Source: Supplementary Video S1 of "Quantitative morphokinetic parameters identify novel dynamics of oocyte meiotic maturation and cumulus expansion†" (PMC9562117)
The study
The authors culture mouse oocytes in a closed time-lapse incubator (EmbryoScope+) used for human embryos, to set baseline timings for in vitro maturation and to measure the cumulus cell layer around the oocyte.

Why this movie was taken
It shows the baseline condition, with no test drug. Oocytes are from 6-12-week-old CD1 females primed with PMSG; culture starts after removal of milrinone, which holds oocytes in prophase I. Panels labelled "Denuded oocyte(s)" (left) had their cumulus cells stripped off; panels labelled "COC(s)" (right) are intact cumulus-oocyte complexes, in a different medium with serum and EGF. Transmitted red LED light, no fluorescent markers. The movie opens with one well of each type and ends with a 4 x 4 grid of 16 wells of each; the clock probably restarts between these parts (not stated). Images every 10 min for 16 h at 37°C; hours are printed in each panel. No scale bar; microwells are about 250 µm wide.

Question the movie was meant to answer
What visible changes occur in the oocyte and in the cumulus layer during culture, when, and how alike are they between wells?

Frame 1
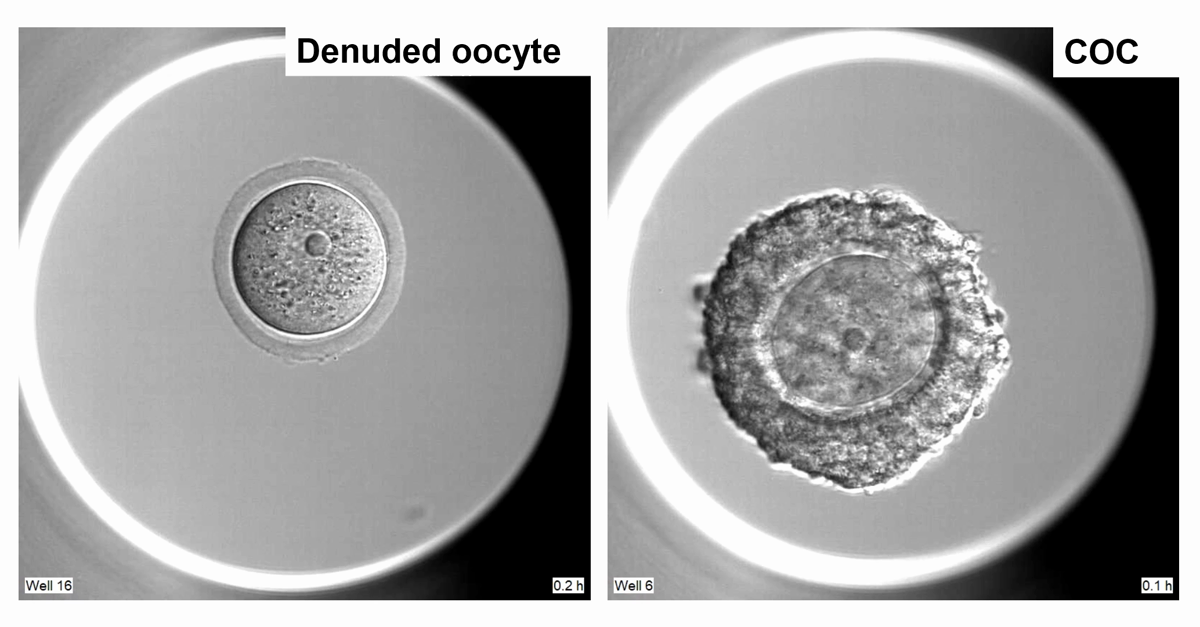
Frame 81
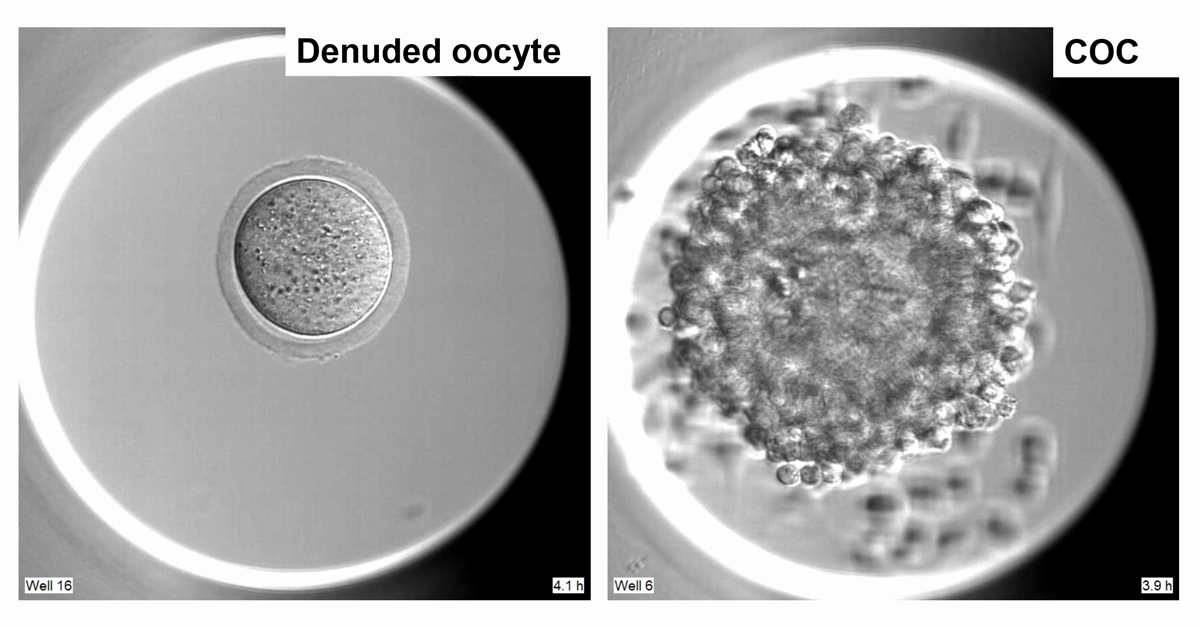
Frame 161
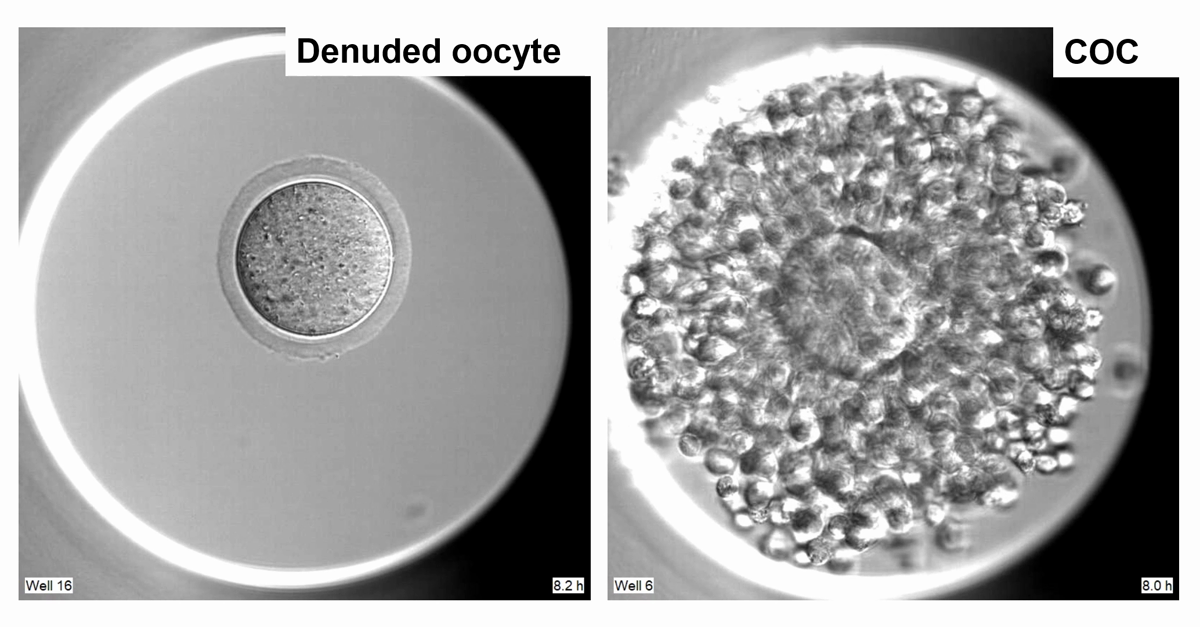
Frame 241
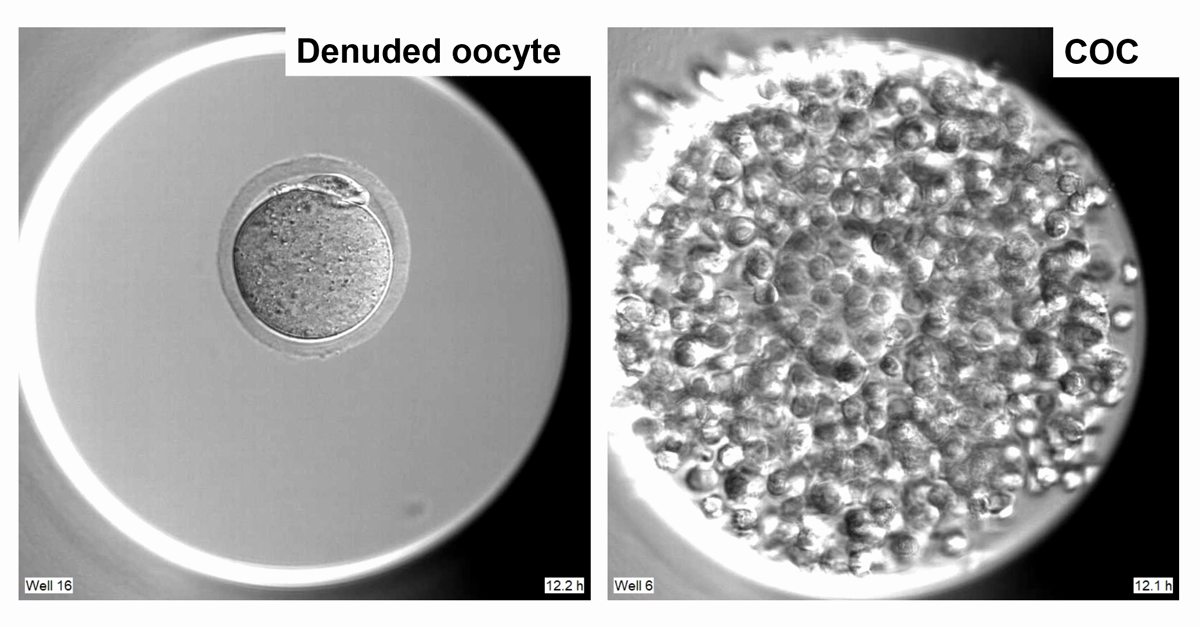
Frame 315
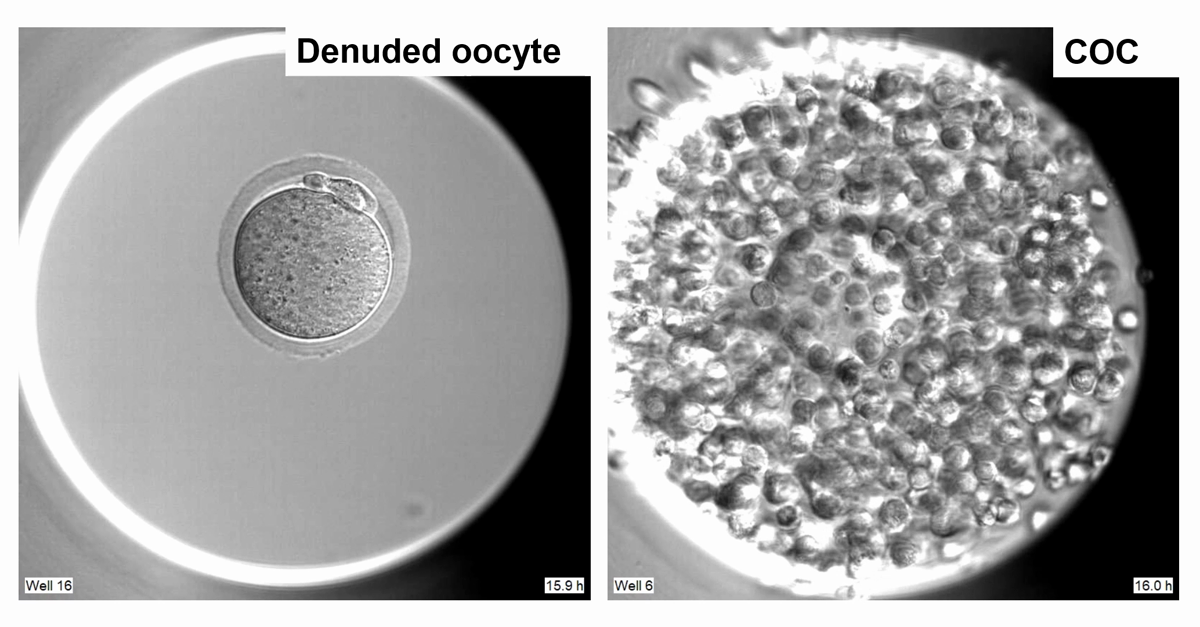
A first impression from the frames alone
Cells leave the cumulus before it swells, and their number differs greatly between wells. Seen: out-of-focus, often elongated cells lie outside the single COC by 0.8-1.8 h and become numerous before most widening. In the grid they are many around Wells 11 and 12 and few around Wells 7 and 16, although all these coats later loosen. Known: EGF-receptor signalling makes cumulus secrete hyaluronan and loosens cell contacts. Inference: an early migratory or adhesive subset, perhaps mural granulosa carried along at collection, or simply handling damage, leaves by a route separate from matrix swelling. Average expansion scores would miss this.

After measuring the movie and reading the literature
Some egg-coat cells crawl out before swelling
In 5 of 11 measured untreated mouse eggs with their cell coats, blurred cells spread over the dish floor around the coat ahead of most of its swelling; in 4 they came late or sparsely, and 2 coats swelled with almost none.

What could not be tested comes first: there is no viability stain, cell marker, floor-focused plane or selective inhibitor, and one well per 4MU dose. Cause and cell identity are therefore inferred.

The first reader saw something real. The floor around the featured complex is almost clean at 0.1 h; blurred cells lie beside it by about 0.7 h and form chains and elongated shapes over two hours. One chain was seen to advance and its leading cell to flatten into a bar, about 15-25 um in 0.6 h (by eye). That is crawling rather than sinking, though only one was followed.

Floor texture there reached 73% of its peak when the complex had made 9% of its 8 h growth. The untreated well in Video S3 did the same: 83% of free floor covered by 2.1 h with the complex only 8% wider. Of nine grid wells with usable masks, three (5, 6, 11) also led swelling; Wells 1, 8, 13 and 15 gained little, mostly late; Wells 7 and 16 gained almost none. So the lead holds in 5 of 11 untreated wells, and the two close-ups may be chosen examples. These values correct a column error in my first report.

Are floor cells independent of swelling? Wells 7 and 16 still grew x1.56 and x1.38 without them, so visible outgrowth is not strictly required. But they grew least of the nine, and floor texture tended to rise with growth (rho 0.50, n=9, not significant). In Video S3 0.5 mM 4MU delays floor cells and 1 mM nearly prevents them to about 5 h, as the paper's expansion is delayed. At 0.1 mM floor area exceeded control. These results do not favour a wholly separate route, and 4MU is not specific.

Preloaded cells explain it poorly in the featured well and Well 11, which start clean, while Well 4 starts with clumps that stay put; but Wells 5, 10 and 12 had loose objects too. Focal plane and position may inflate differences between wells. Mural granulosa carry-over is open.

Fig. 3A shows the cells unlabelled, outside a layer measured at 36, 38, 38 um in the first 2 h; text read does not count them and only cites migration peaking at ovulation. Supplementary Figs S1-S5 were not opened. Nearest paper opened, PMC10628455, already describes adhesive, migratory COCs near ovulation. What remains is the early timing in some wells and the wide variation: a modest new case of known behaviour.

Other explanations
Loose cells carried in at loading (~10% as main source): against, featured well and Well 11 look clean at 0.1 h but become rich; Wells 4 and 16 start with loose objects and stay poor. Limit: by eye, and Wells 5, 10 and 12 also had loose objects at 0.1 h and were rich or moderate later.
Sinking dead cells or debris (~5%): against, one chain advances and flattens; Well 4 clumps stay round and in place. No viability stain.
Damaged or mural granulosa dragged along (~25% as part of the source): not excluded; puncture collection, ragged flaps, no markers.
Focal plane or well position causing much of the apparent difference between wells (~30% as contributor): one displayed plane of 11; several complexes sit against the wall, hiding floor. Against for Well 7, whose plane is near its lower cells yet shows none.
A distinct migratory subset (~10%): untested.
Passive pushing by matrix (~10% overall): against in the 5 leading wells; not excluded in W1, W8, W13, W15, where floor cells come late.

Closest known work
Nearest opened: PMC10628455 (passages). It states that COCs gain adhesive, migratory, invasive capacity after the LH surge, peaking at ovulation (Akison 2012), and measures granulosa adhesion to fibronectin after hCG. Same: adhesion/migration of these cells. Left as new: direct view of cells leaving unexpanded COCs within 1-2 h of culture, and the spread between wells.
Akison et al. 2012, Biol Reprod: the true nearest result; no PMC copy found, NOT opened, so early time points there could already show this.
PMC5805282 (passages): FAK/fibronectin and EGF-like signals in cumulus detachment, migration and expansion; no floor-outgrowth timing found in passages read.
PMC13419792 (preprint, passages): same group; control wells keep few detached cumulus cells, PCSK inhibition leaves many and alters adhesion; late, inhibitor-induced.
PMC10239409 (passages): same assay in ageing mice; cites Akison; no floor-cell measure found.
PMC6396505 (abstract only): HAS2-AS1 and cumulus migration.

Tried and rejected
First masks failed in Video S3 and gave a false ~1,600 um2 baseline in the featured well. One version returned nothing. A half-resolution mask swallowed floor cells into the COC. The two-mask version passed overlays and the denuded close-up. The grid version failed in Wells 2, 3, 4, 9, 10, 12, 14, was briefly wrong in W11 at 2.2 h, and gave a spurious halo in the grid denuded wells, so its 16-well correlations (all non-significant) are not used; the grid has no valid negative control beyond Wells 7 and 16. My first report misread its time columns; with the right ones rho for halo vs growth rose from 0.28 to 0.50, which weakens the separate-route claim. Floor-cell retraction and systematic tracking were not done.

